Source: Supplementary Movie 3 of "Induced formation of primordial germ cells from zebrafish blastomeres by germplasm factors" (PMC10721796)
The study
The authors inject one-cell zebrafish embryos with mRNAs for a mix of germplasm factors (maternal factors involved in specifying primordial germ cells, PGCs), and test what this does to the fate of embryonic cells by transplanting them into other embryos.

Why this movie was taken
It documents the transplantation procedure. Donors were injected at the one-cell stage with nine germplasm mRNAs plus GFP-UTRnanos3 mRNA, a green reporter expressed specifically in normal PGCs and used here to label putative PGCs. Hosts of the same age were injected with a dnd morpholino to remove their own PGCs. At about 4 h post-fertilisation, cells are drawn from a donor with a needle and placed at the edge of the animal pole of hosts, 10-20 cells per host. Green fluorescence is overlaid on grey transmitted light. The first frame shows a grid of embryos: the green-capped left column is presumably donors, the other three columns hosts (not labelled). The movie is edited and ends with older embryos. No clock or scale bar is visible in the frames supplied.

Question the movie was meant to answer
How are cells transferred from donor to host embryos, and what is seen of the labelled cells in the hosts afterwards?

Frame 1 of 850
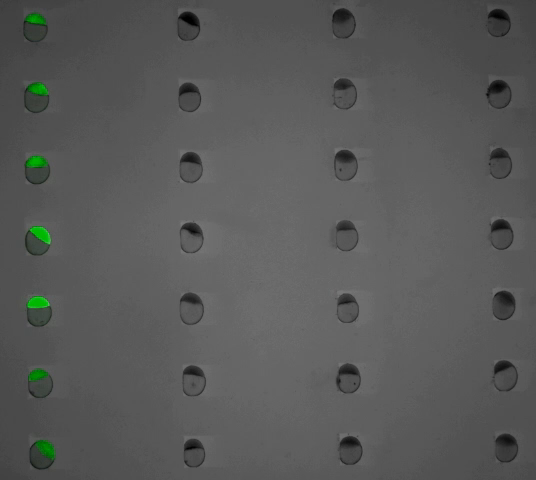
The embryos are zebrafish blastulae, each a cap of pluripotent blastomeres (the blastoderm) on a large yolk cell. The cap looks dark in transmitted light because its cells scatter it. It still sits on top of the yolk with little sign of epiboly, consistent with the stated 4 h.

Normally only the few cells that inherit maternal germplasm become PGCs, which later migrate to the gonad. Hosts received dnd morpholino; from other work, PGCs without Dnd lose their fate and disappear, leaving the germline niche empty. The experiment asks whether donor blastomeres given nine germplasm factors behave like PGCs there.

No transfer has happened yet. All seven presumed donors express GFP across the blastoderm but not detectably in the yolk, as expected if injected mRNA moved into the dividing cells; the brighter caps probably reflect differences in dose. The 21 presumed hosts show no GFP, so later signal in them should mark donor cells.

Cap-wide GFP does not prove germ cell fate. In normal embryos, miR-430 represses nanos3-UTR transcripts in somatic cells, while Dnd protects them in PGCs. At this age, GFP made before clearance could still persist everywhere, although the germplasm mix may also be protecting the reporter. Loss of PGCs in the hosts cannot be judged here.

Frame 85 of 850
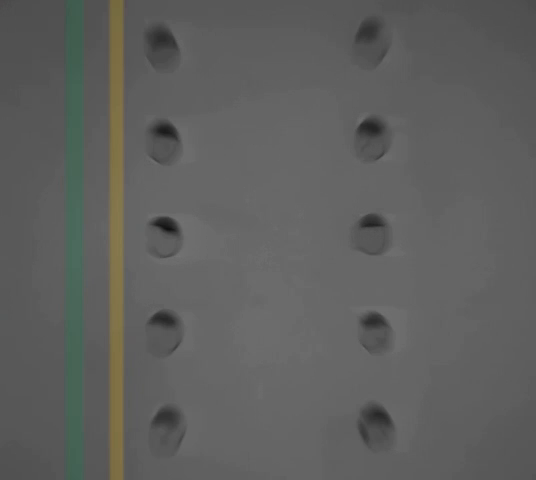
The embryos are shown as a still picture here, so their biology cannot advance: blastoderms, yolks and donor GFP are identical from moment to moment until the edit moves to a closer view, and only labels are added. The unchanging shapes and steady GFP are therefore not evidence of a stable stage or reporter. The labels now confirm the earlier guess that the GFP-positive column is donors and the other three are hosts.

The GFP has not been lost from the embryos; the donors have simply left the field. The stretched, blurred outlines of the ten remaining embryos come from the transition between shots, so they are not evidence of epiboly or cell movement.

The hosts still show no GFP, so the untransplanted baseline stands, although this fading shot would not reveal a few faint cells. Their blastoderms remain caps of cells on the yolk. From other work, blastomeres at this stage are loosely adherent and largely uncommitted, which is why a small graft can usually be taken up among them.

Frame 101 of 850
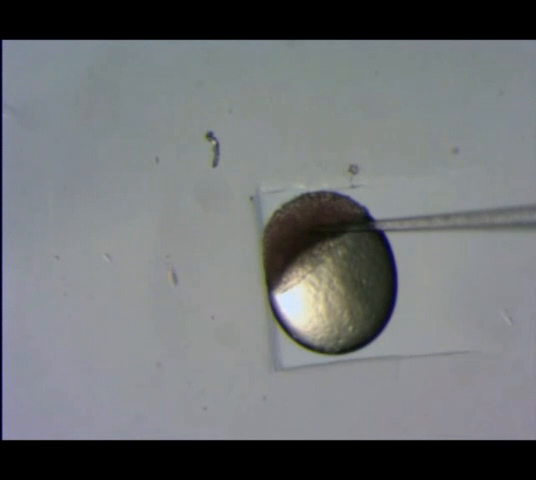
The embryo is being entered by the transfer needle and is probably giving up its first blastomeres; it is presumably a donor, but there is no fluorescence in this view to confirm it. The needle tip first lies just inside the near side of the embryo, close to the blastoderm edge, and pulls clear with an empty-looking lumen. In the current frame the tip abruptly lies within the cap and the lumen is granular and brownish, like the blastoderm itself.

The embryo has also turned in its well, so the blastoderm now meets the yolk at a sharp oblique boundary. Turn, entry and filling all appear in one step, so the edit has probably skipped the first uptake. The new outline comes from the turn, not epiboly, and single blastomeres are not resolved.

No chorion is visible, so the needle has direct access. From other work, it must pass the thin enveloping layer to reach loosely adherent deep cells, which separate without enzymes. Staying out of the yolk matters because a torn yolk cell is often lethal; no yolk leak is visible here.

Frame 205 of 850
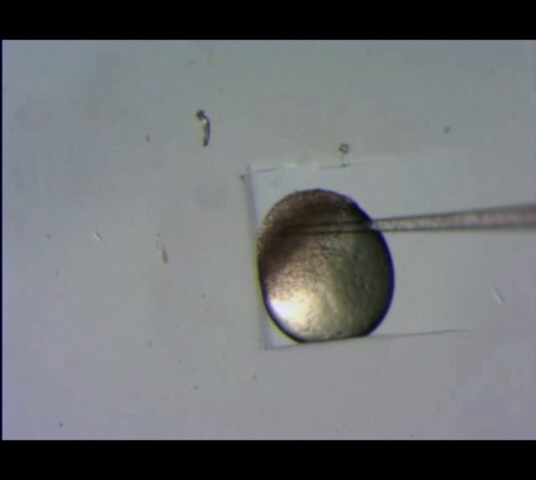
The presumed donor is giving up blastomeres from several parts of its blastoderm as the needle makes repeated strokes. The needle passes far across the cap, draws back almost to the near side, rests at middle depth, then goes deep again by the current frame. During the middle rest, with the needle still, the granular material in the shaft slips slightly toward the tip and then streams away from it. That is direct evidence that material is being drawn up, though cells cannot be counted.

The border between cap and yolk is diffuse during the deep strokes and stays diffuse when the needle is nearly out, sharpening only at middle depth. Such reversal means the embryo is rolling and tilting its cap toward the viewer; epiboly would spread the cells one way.

The yolk cell flattens against the well wall when pushed and rounds up when released, without visible leakage, so its cortex seems intact. The cap does not visibly shrink, as expected if only a minority of its cells, thousands by this stage, is removed.

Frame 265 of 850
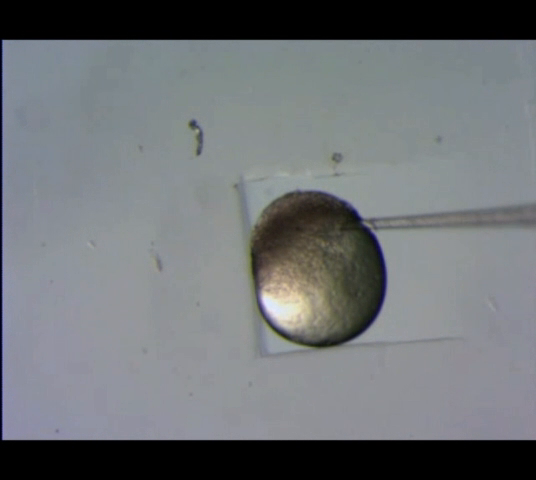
The presumed donor is probably close to the end of cell collection. The needle stays deep across the cap at first, and its contents stream away from the tip, slow and stop; after that they barely move, drifting slightly back toward the tip. The needle withdraws abruptly to about half that depth, pauses, and by the current frame has only its tip inside the near edge. Uptake therefore seems to be over before the needle leaves. The lumen stays granular as it comes out, which fits blastomeres being held in the glass, though they cannot be counted.

At the exit point the embryo's outline is puckered around the glass. The surface probably clings to the needle there because the enveloping layer is a cohesive epithelium, unlike the loose deep cells beneath it. No cells or yolk visibly spill from the puncture.

The yolk cell, flattened against the well wall during the deep stroke, rounds up again, an elastic recovery that suggests its cortex is intact. The cap-yolk border stays diffuse as the needle withdraws, so the cap remains tilted toward the viewer.

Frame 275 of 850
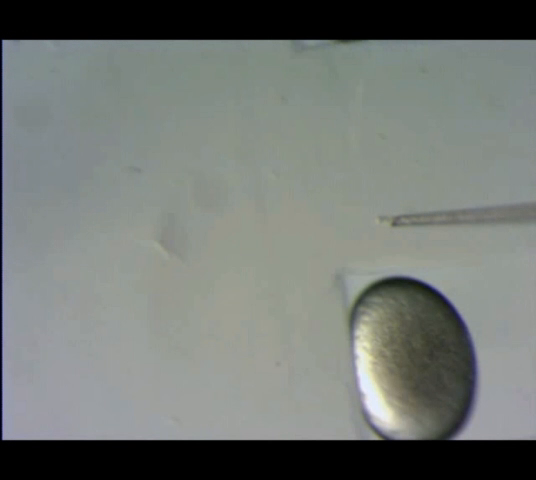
The donor has released the needle, and its blastomeres are probably now in transit to a host. The needle comes out quickly and its lumen stays granular outside the embryo, consistent with the uptake seen inside the donor, though none can be counted. A small refractile clump clings to the tip and shifts shape; it could be blastomeres, torn enveloping layer or debris.

The donor's pucker relaxes almost at once, leaving at most a slight flat spot and no visible leak of cells or yolk. That speed suggests passive recoil of the surface layer; true wound closure, by actin contraction in other epithelia, cannot be seen here.

The stage then carries the donor out sideways and brings another embryo beneath the needle. A sideways step is what moving from the donor column to a host column would need, so this is probably a host, although without fluorescence that is not confirmed. Its cap is not distinct, probably because of its orientation. Its oval outline cannot be read as epiboly, since the moving stage also skews the embryos. No cells have been delivered yet.

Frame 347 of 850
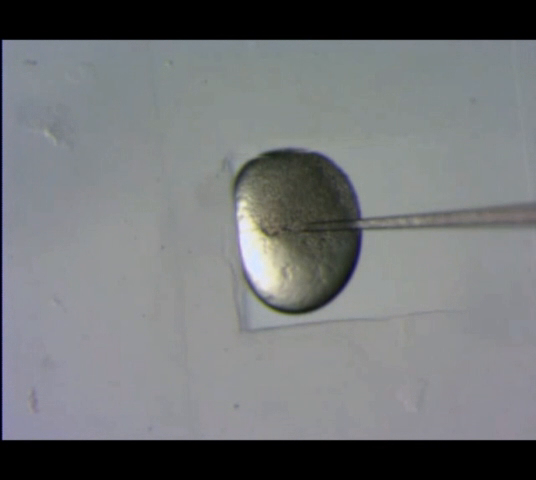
The presumed host is receiving material from the needle, most likely donor blastomeres. The needle is pushed across the embryo until its tip lies, in projection, near the border between granular cap and brighter yolk, then holds almost still. During that hold the granular column in the shaft advances toward the tip and then stops. At the same time the small dark piece already at the tip grows into an irregular, brownish, grainy clump like the load in the glass, and it stays behind in the current frame as the needle draws partly back. Outflow and growing clump together are good evidence of delivery, though some of the clump could be torn surface layer or the material that clung to the tip. No cells can be counted, and without fluorescence their donor origin is unconfirmed.

From other work, normal PGCs start near the blastoderm margin, so cells placed there may reach the cues that guide migration.

The yolk does not visibly leak. The embryo's oval outline persists with the stage still, perhaps reflecting blastula shape or contact with the well wall.

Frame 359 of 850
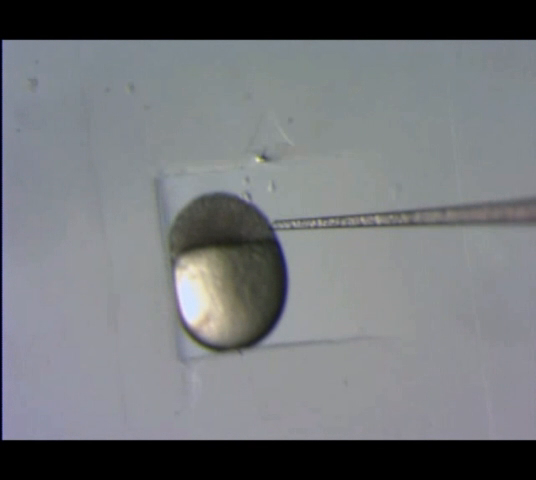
The first presumed host has been left with probable donor cells, and a second is now about to receive some. After the needle came out, the dark clump stayed near the first embryo's cap-yolk border and moved with it, so it is not attached to the glass. With the outflow seen before, this strengthens the case for delivery, though some torn host tissue remains possible. The outline shows no obvious leak of cells or yolk.

The lumen is still granular, which fits one donor's blastomeres being shared among hosts. Material at the tip extends into a short column, then small particles lie loose beside the second embryo. They are probably cells or debris expelled as the needle's contents were pushed forward.

The second embryo comes from the next well along the same column, as expected for another host. It lies in profile, its domed blastoderm meeting the yolk at a nearly flat border, as expected before epiboly's early yolk doming. The tip reaches the side of the cap just above the margin. Penetration and delivery are not yet evident.

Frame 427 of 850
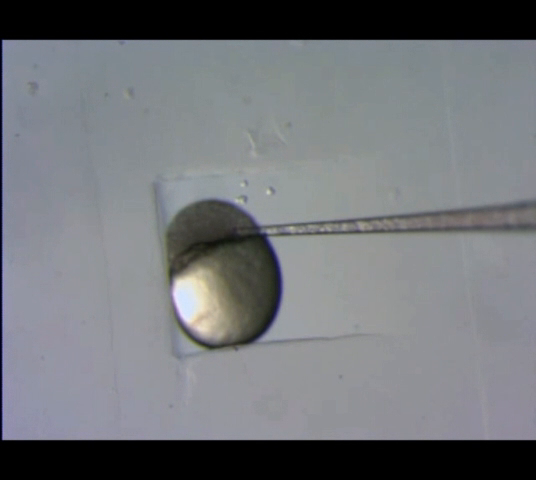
The second presumed host has been entered and is very probably receiving blastomeres beneath its enveloping layer. The needle goes in quickly, then its tip holds almost still within the near side of the cap, just above the yolk border. While it holds, the packed granular column in the shaft slides toward the tip, fastest partway through, then nearly stops before the needle starts to leave. Contents are therefore being pushed into the cap, where spaces among loosely adherent deep cells could take them up. The grafted cells cannot be told from host cells, as no dark clump forms at the tip.

The cap-yolk border changes from nearly flat to oblique and crumpled as the needle enters, then stays so. The lumpy band on the side opposite the needle is probably host marginal tissue folded or tilted into view as the embryo turns. It is too far from the tip to be read as a graft, and too sudden for epiboly. The yolk cell shows no leak.

The loose particles outside now look rounded, which fits shed blastomeres, though debris remains possible; they have not entered the host.

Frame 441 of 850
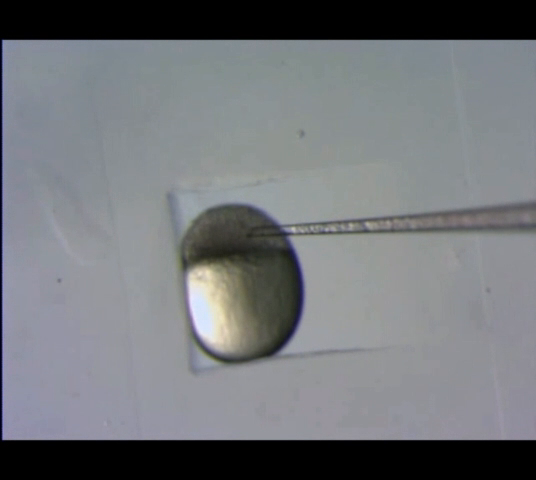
The second host has been left behind, and a third presumed host is now entered, probably to receive blastomeres from the same donor load. The second embryo keeps a smooth outline after the needle leaves, with no visible cell or yolk leak, but no graft can be made out among its similar-looking cells. Its cap-yolk border stays oblique and crumpled, so that shape does not depend on continued pushing; the embryo probably rolled and stayed turned.

A small refractile clump sits at the needle mouth in transit, perhaps a blastomere or debris. The tip then enters the third blastoderm quickly, well above the margin, and edges deeper. The lumen is still granular outside the embryo, so cells remain for this host; it looks clearer near the tip, where contrast inside the cap is poor.

The third host's blastoderm stays domed above a nearly level yolk border, so entry hardly deforms it. Delivery into this host has not yet been seen.

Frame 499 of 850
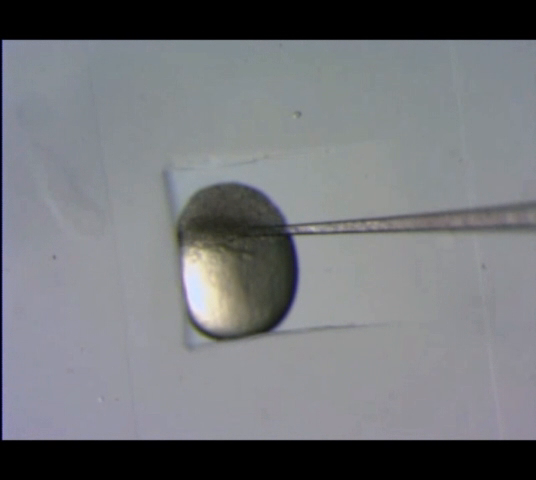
The third host is very probably receiving blastomeres at its blastoderm margin. Early in the interval the embryo is shifted against the needle, so the tip moves from well inside the cap to the cap-yolk border, then holds nearly still before easing back slightly at the end. During the hold the granular column in the shaft slides steadily toward the tip and comes to rest well before withdrawal, so the load is being pushed out here as in the earlier hosts.

The border beside the tip changes abruptly from nearly level to dark and wrinkled, and irregular folds persist just onto the yolk side. The speed and position suggest that the needle is dragging or indenting marginal cells and the underlying yolk surface, rather than epiboly. Expelled cells could add to these folds, but no distinct graft can be picked out. This host is now clearly deformed, unlike at first entry.

The lumen is still granular when flow stops, so only part of the load has been used. The yolk cell keeps its smooth outline with no visible leak, suggesting that it tolerates this contact.

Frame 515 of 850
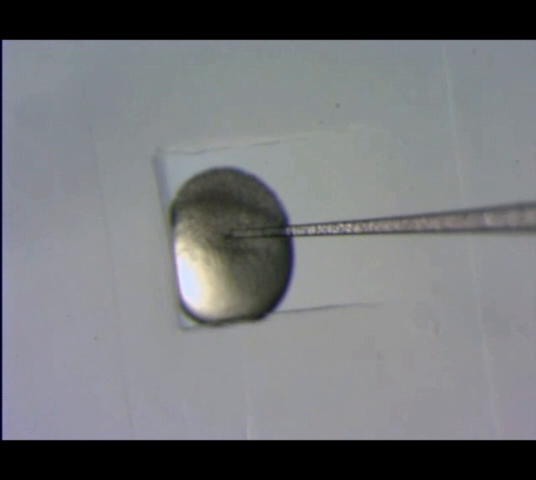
A fourth presumed host is now entered and is probably about to receive blastomeres near its margin. The third host leaves the field with its visible yolk smooth and unleaking, but its cap goes out of view, so its graft cannot be judged. The needle lumen is still granular between embryos and a refractile bead sits at its mouth, which fits cells remaining for another host.

The tip enters the fourth blastoderm well above the margin, pauses, then comes to lie at or just past the cap-yolk border as the embryo is shifted against it. The border abruptly turns curved and diffuse, and the vegetal yolk flattens against the well wall. That fits tissue being dragged or the embryo tilting, not epiboly. No distinct graft appears, so delivery into this host is not yet shown.

Repeating this manoeuvre suggests deliberate placement near the margin. Fine yolk-side wrinkles were already present here as the needle first reached the upper cap, so some of the third host's folds may not have been caused by the needle.

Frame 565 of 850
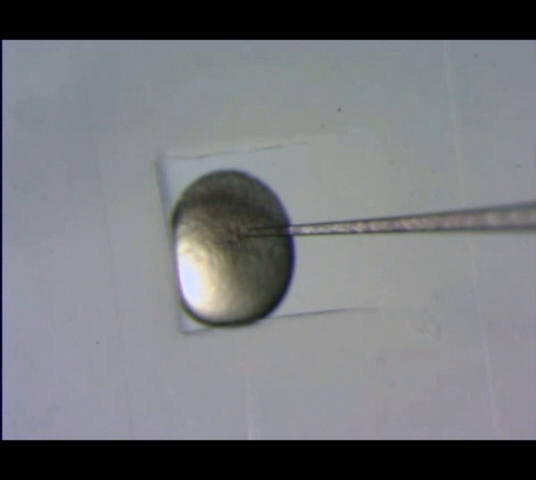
The fourth host is very probably receiving blastomeres at its margin. The needle tip holds almost still at the cap-yolk border for most of the interval, and the granular column in the shaft moves toward it, slowly at first, then in a faster surge, then stopping. Small brownish grains become clearer at its mouth over the same period, and as the needle eases back slightly at the end some of this speckling stays just ahead of the tip. That fits cells expelled among loosely adherent host cells, though the speckling is fainter than the first host's clump and could include torn or indented host tissue.

The lumen is still granular after the flow stops and looks smooth only in the last moment, when needle movement could blur it, so the load is not used up.

The yolk cell's flattened vegetal side rounds up early, while the needle is still inside, consistent with elastic recovery after the push. No yolk leaks. The cap-yolk border does not advance, so epiboly is not evident.

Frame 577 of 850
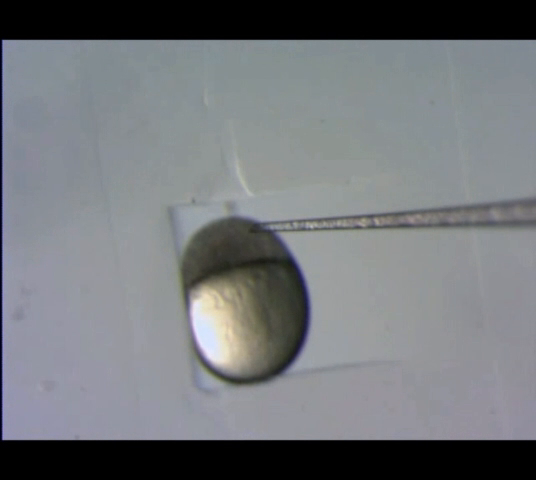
The fourth host has been left with probable donor cells, and a fifth presumed host is now being entered through the upper part of its blastoderm. Faint dark speckling stays near the fourth embryo's cap-yolk border and travels with it after the needle withdraws. That fits grafted blastomeres but could include torn or folded host tissue. The outline closes smoothly with no visible leak.

The lumen is clearly granular in transit, so cells probably remain for this host.

The fifth blastoderm is a dense dome meeting the yolk at a sharp border. Its yolk surface already carries fine wrinkles before contact, so such folds are probably a pre-existing feature of the yolk's surface layer, and are weaker evidence of needle damage or grafting in earlier hosts. The tip lies just inside the cap near the animal pole, far above the margin, with little deformation. Delivery into this host has not yet been seen.

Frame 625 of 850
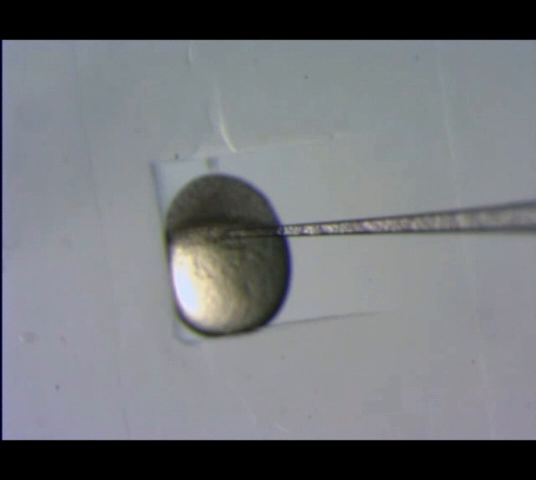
The fifth host is very probably receiving blastomeres at its margin, as in the third and fourth hosts. The embryo is quickly shifted against the needle, so the tip goes from near the animal pole to the cap-yolk border, then holds almost still. The bright patches in the shaft first stand still and then advance toward the tip before stopping again, so contents are being pushed into the embryo. No distinct graft grows at the tip, and single expelled cells cannot be resolved. The lumen outside stays granular, so some load remains.

The sharp border turns diffuse during that first shift and stays so, which suggests tilting or local indentation rather than epiboly. A short crease appears beside the tip on the yolk side and then softens. Unlike the finer wrinkles already present, it is probably caused by the needle pressing on the surface. The vegetal yolk flattens with the push and partly rounds up during the hold, without visible leakage, which fits an intact, elastic yolk cortex.

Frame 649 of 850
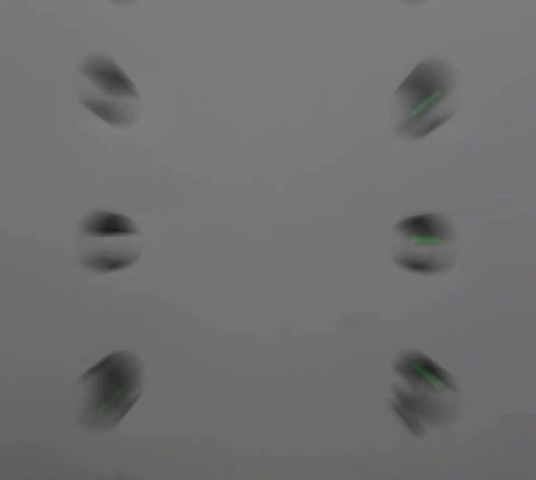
Donor cells now appear to be in the hosts. A cut leads to another embryo, probably a later host, where the needle tip holds near the diffuse cap-yolk border and then withdraws. The lumen outside this embryo looks mostly clear rather than granular and nothing advances along it, which fits most of the load having been expelled before this shot. The outline stays smooth, with no visible leak.

The edit then shows six embryos, presumably transplanted hosts, and four carry clear localised GFP. Hosts showed no GFP before, and donors had it across the whole cap, so a small patch is best explained by grafted donor blastomeres. This agrees with the outflow seen in the hosts under the needle, though these embryos cannot be matched to them. One shows no clear GFP and another only a trace, so the grafts may differ in size, depth or reporter level.

Several patches lie near the cap-yolk border, supporting marginal placement. Their streaked shape is transition blur, not cell alignment or migration, and GFP this early still does not prove PGC fate.

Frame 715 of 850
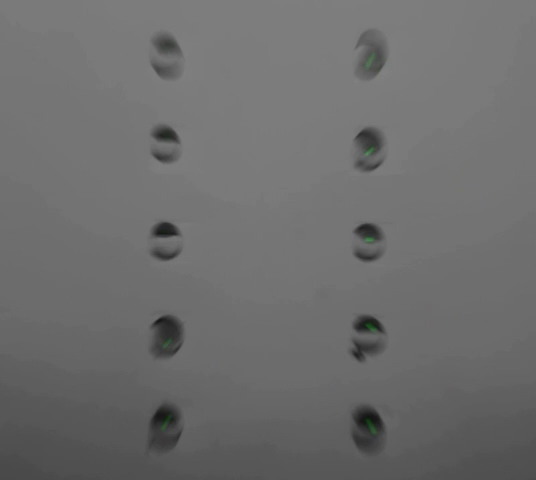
The grafted donor blastomeres sit as one small cluster in nearly every host. Of the 28 embryos in the group, about 20 show an obvious GFP spot, several more a faint one, and at most two or three show none or only a trace. None has the donors' cap-wide signal, so all 28 are presumably hosts and grafting has worked in almost all of them. Spot brightness varies several-fold, probably with the number of cells received, their depth and the donor's reporter level; the blank embryos may have grafts hidden on the far side or be ungrafted.

The clusters and caps are exactly unchanged while the embryos are in clear view, as in a held picture, so this cannot show whether donor cells are settled or mixing, or whether epiboly has begun. Some clusters lie well inside the blastoderm rather than at its margin, and tilted embryos make their true depth uncertain.

A few hosts have a dark bead or tag at the surface, perhaps extruded cells or debris. The final stretched spots are transition blur again. GFP still shows donor origin, not PGC fate.

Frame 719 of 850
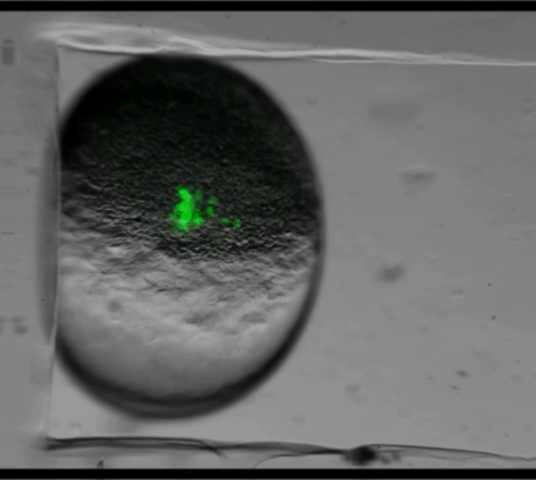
This host holds a small graft of donor blastomeres just above its blastoderm margin, now close enough to show its cellular make-up. A bright, partly merged core is flanked by several separate round GFP spots, the farthest two lying off to one side along the margin. This refines my last note: at least in this host, the graft is looser than one compact cluster. The pattern fits the stated 10-20 cells, although overlap in the core prevents a count.

The separate spots probably reflect weak adhesion between blastomeres, either because the needle left a trail as it moved or because host cells have begun to intermingle with them. Their arrangement holds through the zoom, so migration is not shown. The unequal brightness could reflect depth as well as reporter level.

GFP stays confined to the graft against a very faint cap-wide haze, probably background. The cap reaches about halfway down the embryo, but tilt prevents judging epiboly.

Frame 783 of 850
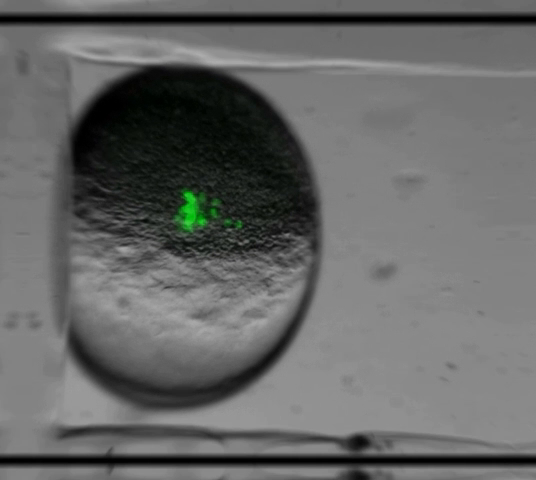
The host and its graft do not change. The bright core, the separate GFP-positive cells beside it and even the fine texture of the blastoderm keep exactly the same arrangement, and the slight shrinkage at the end affects the whole view, so it is the edit zooming out and not the embryo contracting.

Living blastomeres at this stage usually jostle, bleb or divide within minutes, so this complete stillness means the shot is almost certainly a held still image. It therefore cannot show that the donor cells are settled or unable to migrate.

What the view does support is placement: donor-derived cells lie in the host near, but slightly above, the blastoderm margin. Whether they keep the reporter as PGCs do, or lose it as somatic cells would, needs an older embryo.

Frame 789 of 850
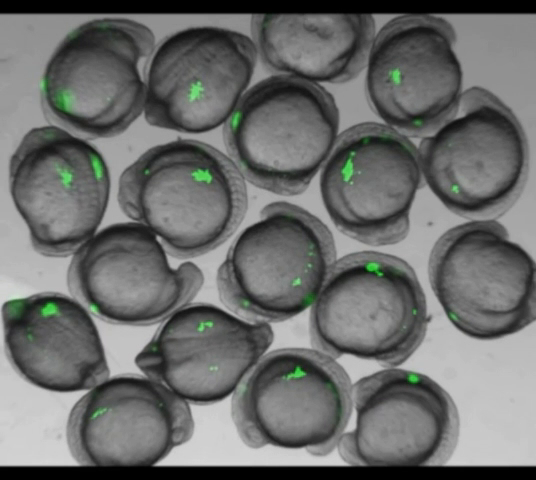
The donor-derived cells have probably behaved like PGCs: they survive in the hosts, keep the reporter, and many have gathered beside the trunk. The edit jumps several hours, past gastrulation, to embryos with somites, optic rudiments and tails lifting from the yolk, roughly 16-18 h by normal staging. Most of these presumed hosts carry one or two compact GFP clusters where trunk meets yolk, and at least one, seen from its back, has GFP on both sides of the midline.

The repeated position favours guided migration over passive scatter. In normal embryos PGCs follow Cxcl12 through Cxcr4b toward the future gonads, which these hosts' somatic tissue probably still supplies. The journey itself was not filmed.

Scattered cells, including one near a head and a row along another trunk, may be stragglers or other fates. Diffuse patches could be out-of-focus clusters or donor-derived somatic tissue. Retained GFP is now stronger evidence for PGC fate than in the blastula, but stable protein could linger, and neither germline function nor loss of host PGCs is shown.

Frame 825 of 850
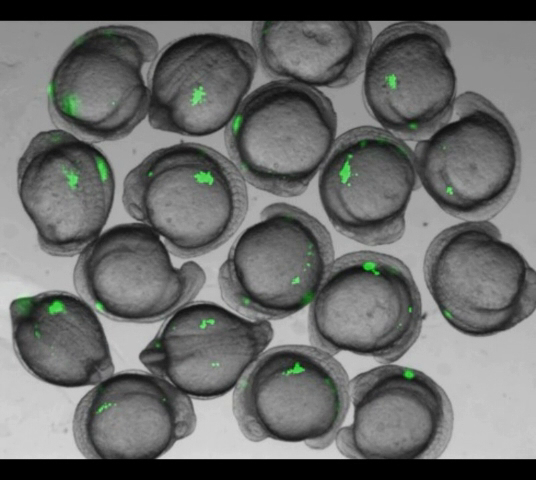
The hosts and their donor-derived cells do not change: after the zoom settles, every GFP cluster keeps its place and shape relative to the somites and yolk. This is almost certainly a held image, so it cannot show whether the cells have stopped migrating.

The clearer view does strengthen the survival result. GFP is evident in about 17 of 18 embryos, with only a trace in the last, which is partly out of view. Where clusters fray at their edges, the labelled cells look like small, separate dots rather than the elongated fibres expected of muscle. That fits rounded PGCs gathering together, although the resolution is too low to judge cell shape firmly.

The diffuse patch filling a projecting end of a host seen from its back could be an out-of-focus cluster, but it could also be donor-derived somatic tissue holding leftover GFP. Donor cells may therefore not all have become PGC-like.

